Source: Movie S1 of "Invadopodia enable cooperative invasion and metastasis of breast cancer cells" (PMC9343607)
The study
The authors use two isogenic mouse breast cancer cell lines, 4T1 and 67NR. Earlier work showed that both grow primary tumours in Balb/C mice but only 4T1 metastasizes. The authors ask how cancer cells with different invasive abilities behave alone and when mixed, in culture and in mice.

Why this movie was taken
Invasion involves both matrix degradation and cell migration, so the authors compared migration of the two lines in a scratch assay. Cells were grown to confluency on poly-L-lysine-coated plates, and a pipet tip was used to make a wound across the monolayer. Top panel: 4T1; bottom panel: 67NR. No drug treatment is mentioned. The images are greyscale, from a widefield microscope with a 10X objective, and no fluorescent marker is described for this movie. Images were taken every 10 min; the printed clock (hh:mm) runs from 00:00 to 52:10. Some frames in the file appear to be repeats. Scale bar 100 µm. Individual cells were tracked by hand.

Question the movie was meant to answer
How do cells of each line move after the monolayer is wounded, and do the two lines differ in their migration?

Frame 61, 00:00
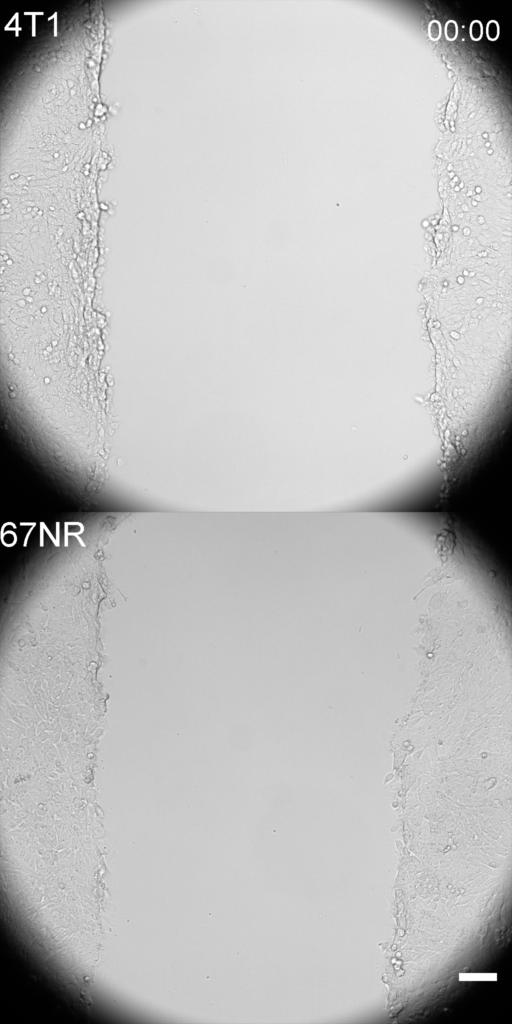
Two sister mouse mammary carcinoma lines, metastatic 4T1 and non-metastatic 67NR, have each just lost a strip of confluent monolayer, and the cells along the cut now border open substrate. In a packed sheet, neighbours restrain one another through contacts and crowding. Work on other wounded monolayers shows that a free edge relieves this: Rac- and Arp2/3-driven actin pushes out lamellipodia, integrins grip the surface, and myosin pulls the cell body forward. Cells that keep cadherin junctions tend to advance as a sheet, whereas weakly attached cells leave singly. Poly-L-lysine holds cells mainly by charge, so they probably rely on matrix proteins from serum or their own secretion for traction. With no matrix to degrade, the assay isolates motility from proteolysis, although division could also help fill the gap over two days.

At this moment neither line has begun to invade the gap, which is roughly 0.8–0.9 mm wide in 4T1 and slightly narrower in 67NR. The 4T1 margins are thick and ridged, probably where the tip rolled the sheet back, and many rounded cells, either dividing, dying or loosely attached, sit on the layer. The 67NR sheet lies flatter, with elongated, closely packed cells and a thinner, ragged edge. These differences do not yet reveal which line migrates better.

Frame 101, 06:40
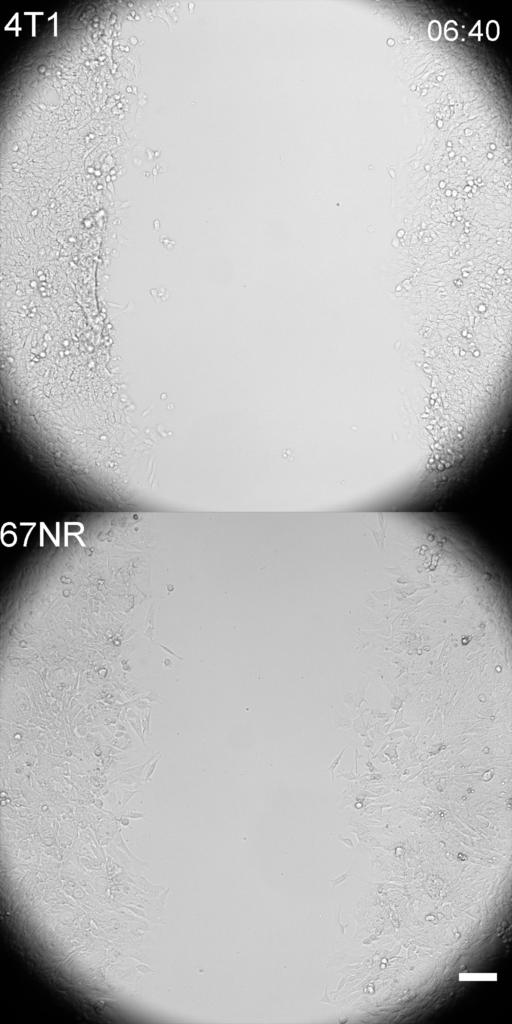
Both lines have begun moving into the wound, and 67NR, the non-metastatic line, is clearly ahead. Its margin flattens over the first two hours. By about three hours, spindle-shaped cells point into the gap, and some now stand apart from their neighbours. This suggests weak cell-cell adhesion and front-rear polarity, probably set by Rac-driven protrusion at the free side and myosin contraction behind. Each 67NR edge has advanced roughly 100–130 µm, too soon for division to explain much of it.

4T1 cells advance less and more unevenly, as a low fringe of thin, spread cells that stays closer to the sheet. The rolled ridge relaxes on one side but partly persists on the other, so some of the lag may be recovery from the scratch rather than poor motility. Small rounded 4T1 clusters appear abruptly out in the gap, and some do not stay, so they are probably loose cells settling rather than migrants.

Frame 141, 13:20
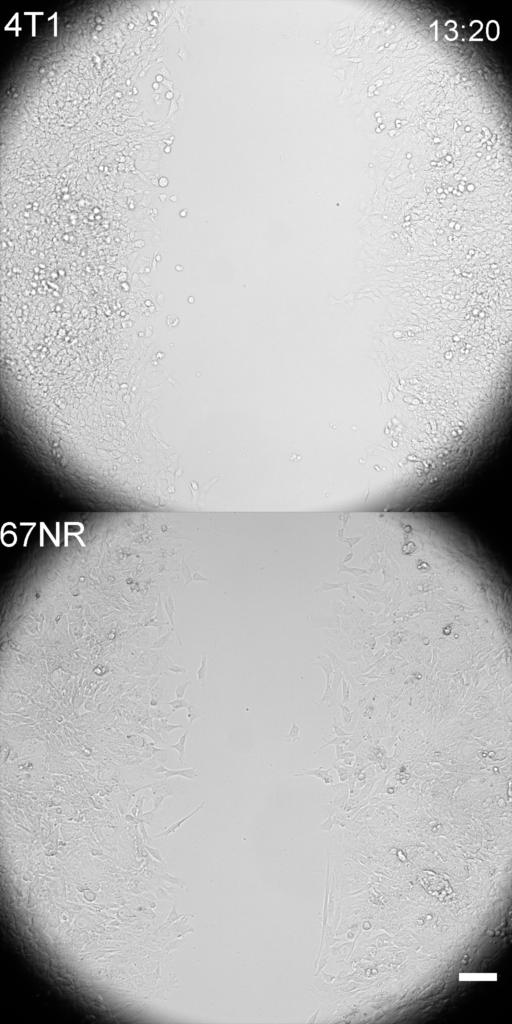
4T1 has picked up speed, so the two lines now advance at similar rates, and 4T1 may be slightly faster. Its gap narrows by roughly 200 µm, to just over 500 µm, while the 67NR gap loses about 130 µm and reaches 350–400 µm. The rolled 4T1 ridge flattens by about 10 h, and low, spread cells then extend ahead of where it stood. This strengthens the idea that scratch recovery caused part of 4T1's early lag. The 4T1 front stays mostly continuous with the sheet behind, suggesting that junctions still couple the cells. Bright rounded cells on the sheet could be dividing or loosely attached.

67NR leaders keep changing shape and direction. Some point into the gap, others lie along the margin, including one very long cell, so effort is probably spent on turning rather than net advance. One cell now stands alone well ahead, probably a recent detachment from a protruding leader. 67NR keeps its lead, mostly gained earlier and helped by a narrower starting wound.

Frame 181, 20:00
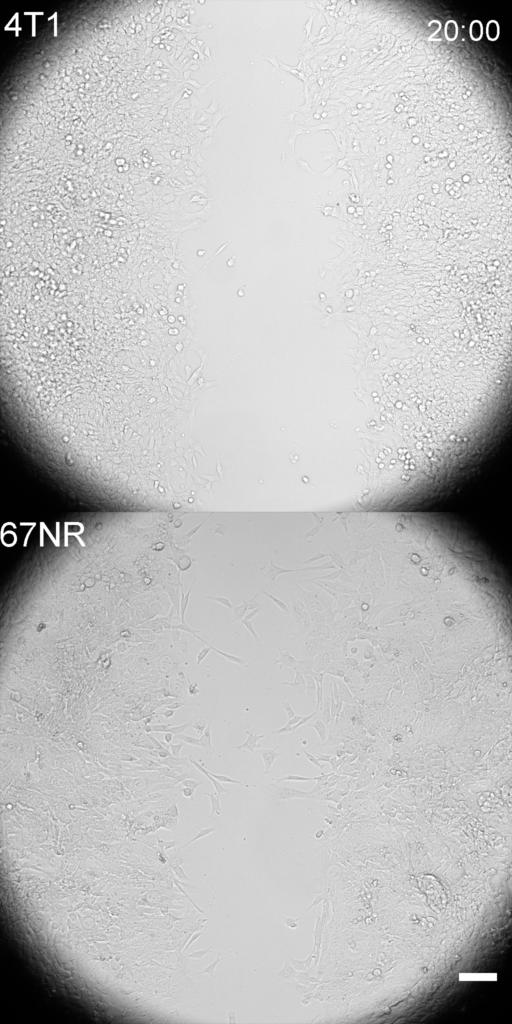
The two lines now fill the wound in different ways: spindle cells scatter out of the 67NR margin, while 4T1 mostly advances as a sheet. In 67NR, spindle cells stretch from the margin, detach and enter the gap, so the one clear loner has become several, and leaders from both sides nearly meet in places. Between about 16 and 19 h, a few meet in the gap, then stand apart again, which fits weak, transient contacts and probably repulsion on contact. 67NR is not all loose, though: along part of its margin very flat, spread cells advance side by side with a smooth front. Elsewhere the margins remain nearly 300 µm apart. One 67NR cell in the gap rounds up at 18:30, becomes two round bodies by 19:10 and respreads by 19:50, so division already adds cells there.

The 4T1 gap shrinks to an average of about 300 µm (roughly 190–390 µm along its length), at a rate similar to before, suggesting sustained sheet motility rather than just scratch recovery. Its front is loosening slightly: a few elongated leaders protrude, one spindle cell stands free, and marginal cells encircle a bare pocket. Its cells nevertheless remain mostly coupled.

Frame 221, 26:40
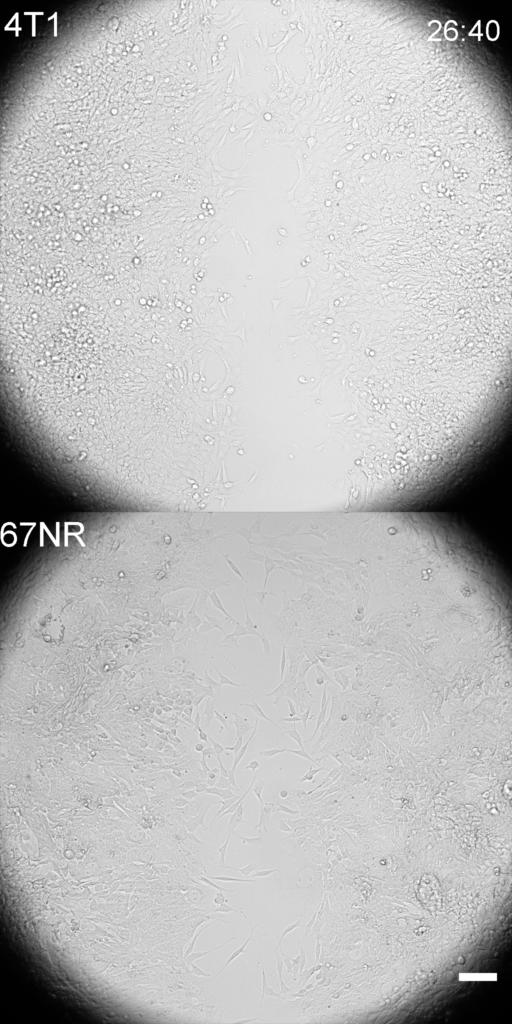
Both wounds are closing, but by different means. In 67NR, spindle cells from both sides mingle in the middle, and by 22 to 24 h several long cells converge there, while patches of very flat cells spread in behind them from the margins. Together they already leave less bare substrate than 4T1, about 70 µm on average along a line across the wound, helped by the early lead and the narrower starting gap. The spindle cells don't seal into a sheet: their axes point in many directions and bare pockets stay open toward both ends, supporting weak adhesion and frequent repolarisation after contact. At least one more cell there probably divides, rounding at 20:40, becoming two-lobed by 21:00 and respreading.

4T1 now closes faster, losing about 190 µm of gap in this interval against about 130 µm in 67NR. Its two fronts have just met near one end, around 26:00 to 26:40; the gap averages about 100 µm, and up to about 200 µm stays open toward the other end. Thin spindle leaders fringe much of the front and arch around bare pockets, so the front is looser than a pure sheet, although dense, coupled cells follow closely. Leaders probably pull while crowding and perhaps division supply cells behind. Rounded clusters near the front could be dividing or loosely attached cells.

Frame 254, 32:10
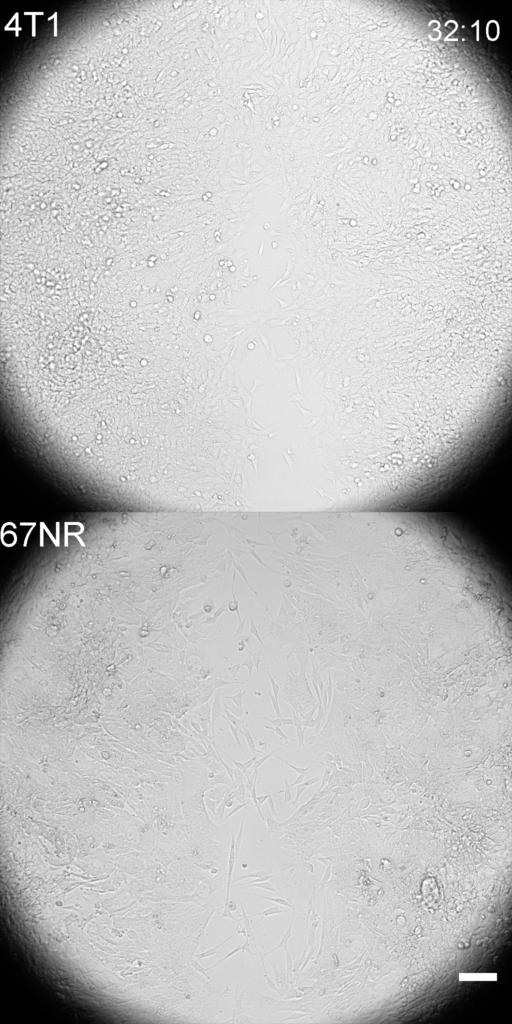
4T1 has caught up with 67NR in filling space: in the central strip of each wound only about 3 to 5% of the substrate is still bare. The 4T1 fronts have merged at the end where they first met, and thin cells from both sides now touch across part of mid-wound. Between these bridges about 100 µm or less stays open, and the slow end has narrowed to roughly 150–180 µm. Spindle leaders cross first and denser cells follow closely, and the layer moves mostly toward the gap at about 5 µm/h, probably kept directional by crowding behind. Division helps: a rounded cell in the new seam splits in two at 27:00, and a spindle cell in the gap rounds at 28:10, splits at 29:20 and its daughters respread within an hour.

67NR cells move locally almost as fast, about 7 µm/h, but only about 2 µm/h of this is toward the gap. Its spindle cells keep turning, and one stretches about 200 µm along the wound rather than across it. Flat cells spread from the margins cover much of the ground between them, yet small bare pockets persist. Motility is therefore not lacking; weak cohesion and low persistence probably limit the last filling. A few 67NR cells in the gap have rounded, two of them at about 31:50, and may be entering mitosis.

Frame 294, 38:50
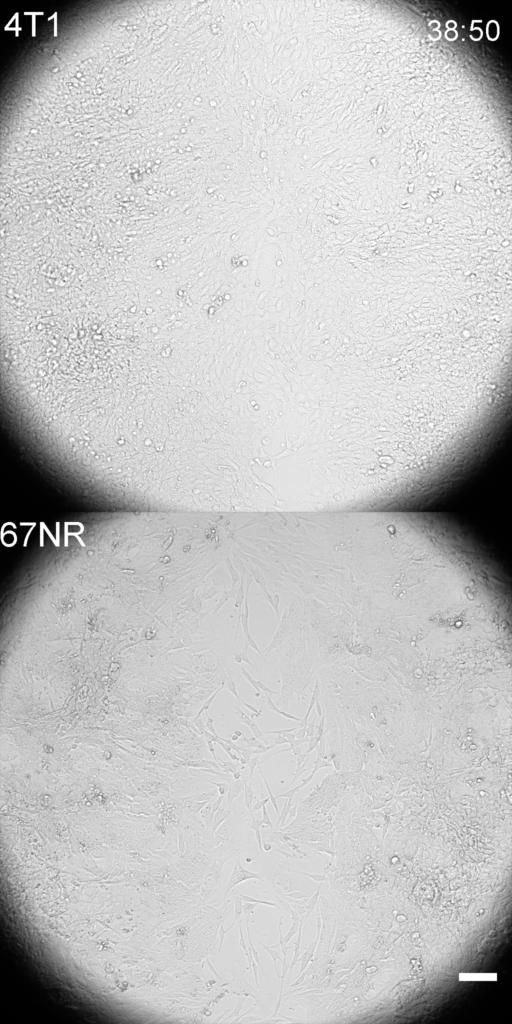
4T1 has now sealed most of its wound. Cells from both sides have joined across mid-wound, and only a pocket at the slow end, roughly 100–150 µm wide, stays bare. The closed part carries thin, spread cells rather than a packed layer, so the cells probably reach each other by stretching and crawling first, with density recovering later. Rounded clusters on the new layer could be dividing, dying or loosely attached cells.

67NR comes close but does not close. A thin layer of flat cells now covers most of the strip, with smooth curved edges where it advances, and crossing spindle cells frame the few pockets left bare, the largest roughly 75 by 160 µm. Spindle axes keep changing, and net movement toward the gap is slow, about 1.5 µm/h against 4 µm/h in 4T1, although local speeds are alike. This strengthens the case that low cohesion and low persistence, rather than immobility, limit filling. The sheet behind also contains dense heaps of cells. Division adds 67NR cells in mid-wound: two cells round up at 37:30 and 37:50, appear as pairs by 38:30 to 38:50 and respread within the next half hour or so. Another, round since about 32 h, breaks into lobes at 33:40, which could be a blebbing division or death.

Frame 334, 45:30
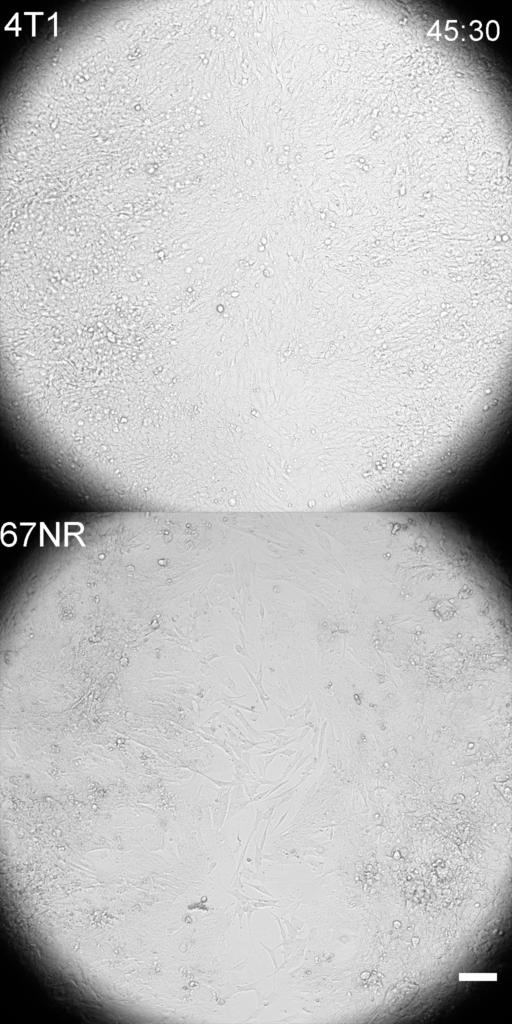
4T1 has now closed essentially the whole visible wound. The last pocket, at the slow end, is crossed by thin, spread cells, and no clear bare strip remains. With the free edge gone, the task shifts from advancing to restoring density. 4T1 moves more slowly than before, about 4.5 µm/h, and contact on all sides probably damps protrusion as in other monolayers; 67NR slows too, however, so crowding or culture age may contribute. The seam is still sparser than the flanks, which supports spreading and crawling first, with infilling later, and its cells now tend to lie along the wound while flank cells lie across it. Many rounded cells remain on the flanks; some may be dividing.

67NR spindles lie closer together in mid-wound and some align obliquely in loose bundles. Thin flat cells cover nearly all the ground around them, so the bare area has shrunk to a few pockets, the clearest about 100 µm across toward one end. Individual cells keep shifting and re-orienting. Behind the margin, one heap looks denser and more compact, suggesting that cells pile up rather than push the front forward. A dark clump near one margin appears abruptly at about 45:00, so it is probably loose or dead cells rather than migrants.

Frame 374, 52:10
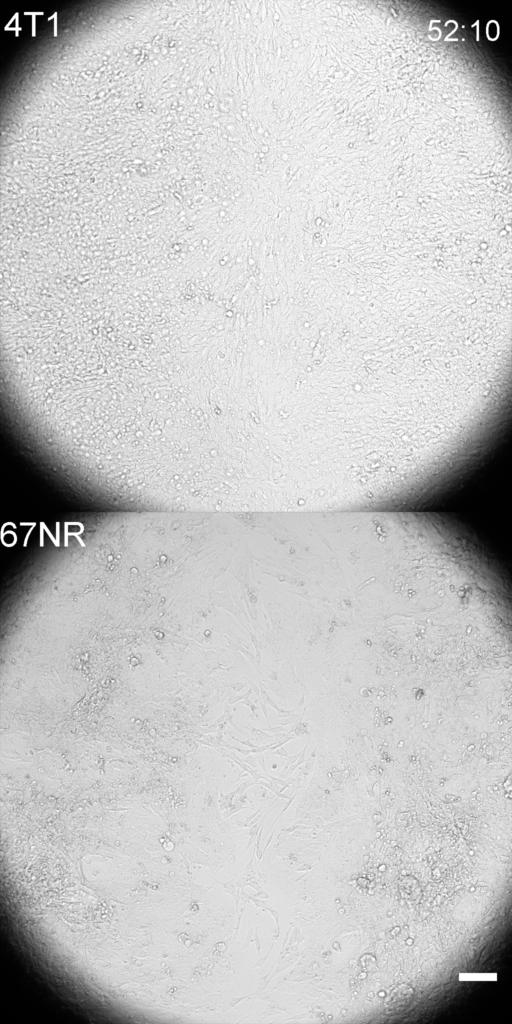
Having lost its free edge, 4T1 has shifted from closing the wound to consolidating the layer. The seam stays covered, and many of its thin cells lie along the old wound axis, probably because opposing fronts pressed together and turned cells sideways. Flank cells still drift toward the seam at about 2 µm/h and the seam grows denser, yet it remains sparser than the flanks, so restoring density lags behind closure. Rounded cells now dot the layer closer to the seam, but they could be dividing, dying or loosely attached.

67NR has covered most of its wound but not sealed it: a pocket roughly 100 µm across stays open at one end, and mid-wound spindles re-orient with little net movement. Its layer is also fragile. At about 48:50 a sharp-edged hole, roughly 50 by 100 µm, opens in the flat layer near one margin with rounded cells gathered at its rim, and it is covered again by about 50:30. Behind the same margin, an already pale pocket becomes a sharply outlined, rounded hole while nearby heaps stay compact. Contractile cells drawing together, or local detachment, could cause both. The earlier dark clump drifted away by 46:30, so it was loose cells or debris.

Over 52 h, the lines differ mainly in coordination and persistence: 67NR started faster but scattered, whereas 4T1 closed the gap completely. Closure alone does not measure single-cell speed, and division contributes in both lines.

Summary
Cutting the monolayer gives marginal cells a free edge, and in both lines they respond by spreading and crawling into the bare strip. Actin protrusion, substrate adhesion and myosin contraction probably drive this, though none is labelled here. The lines differ mainly in how cells stay together and hold direction. By 06:40, 67NR leads, with spindle cells pointing into the gap, while 4T1's ridged, rolled margin is still flattening. By 13:20 both advance at similar rates, and from then on 4T1 closes faster. From 20:00 to 26:40, 67NR spindle cells detach, cross singly and mix in mid-wound while flat cells spread in behind them, whereas 4T1 advances as a dense sheet fringed by spindle leaders. 4T1 fronts first meet near 26:40, match 67NR's coverage by 32:10, leave one pocket at 38:50 and close essentially everything by 45:30. Afterwards the thin seam slowly regains density. 67NR ends as a thin flat layer crossed by spindles, with small bare pockets and a hole behind the margin. Divisions are visible in both lines (67NR about 19 h and 38 h; 4T1 about 27 h and 29 h), so filling is not migration alone.

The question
The movie answers partly. Both lines migrate, so 67NR's failure to metastasize is not explained by immobility. They differ clearly in mode: from 13:20 on, local speeds are alike, but about half or more of 4T1's movement is directed into the wound against about a quarter to a third in 67NR. 4T1 moves mostly collectively; 67NR mixes flat marginal cells with loosely attached spindles that turn often. This fits known differences: 4T1 has E-cadherin, whereas 67NR lacks it and has N-cadherin (PMC11391819). Only 4T1 seals completely (45:30), although 67NR started in front and stayed ahead in coverage until about 32 h. Which line has faster single cells stays unsettled: closure depends on density, cohesion and division as well as speed, the starting wounds were unequal, and 4T1's edge was rolled. The manual tracks, giving speed and persistence across replicate wounds, are needed for that.

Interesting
First, 67NR spindle cells meet in the gap, then separate (16 to 19 h), while flat 67NR cells nearby advance side by side (20:00 to 38:50). Contact inhibition of locomotion without E-cadherin could explain the first, but one cadherin profile must allow both shapes. I am moderately sure of the behaviour, less of the cause. Test by scoring sparse collisions, staining cadherins in flat and spindle cells, and adding E-cadherin.

Second, 67NR forms dense heaps, a lasting hole and a hole that opens and refills within two hours (48:50 to 50:30). Contractile clustering may outcompete adhesion, but local death or detachment could open holes too. I am fairly sure of the pattern, unsure of the mechanism. Test with blebbistatin, a death dye and a fibronectin coating.

Third, 4T1 spindle leaders precede the sheet (26:40), and seam cells later lie along the wound axis (45:30 to 52:10). Leaders may guide followers, and colliding fronts may realign cells. Confidence is moderate. Test with laser ablation of leaders, traction mapping, and mitomycin C to separate division from migration.

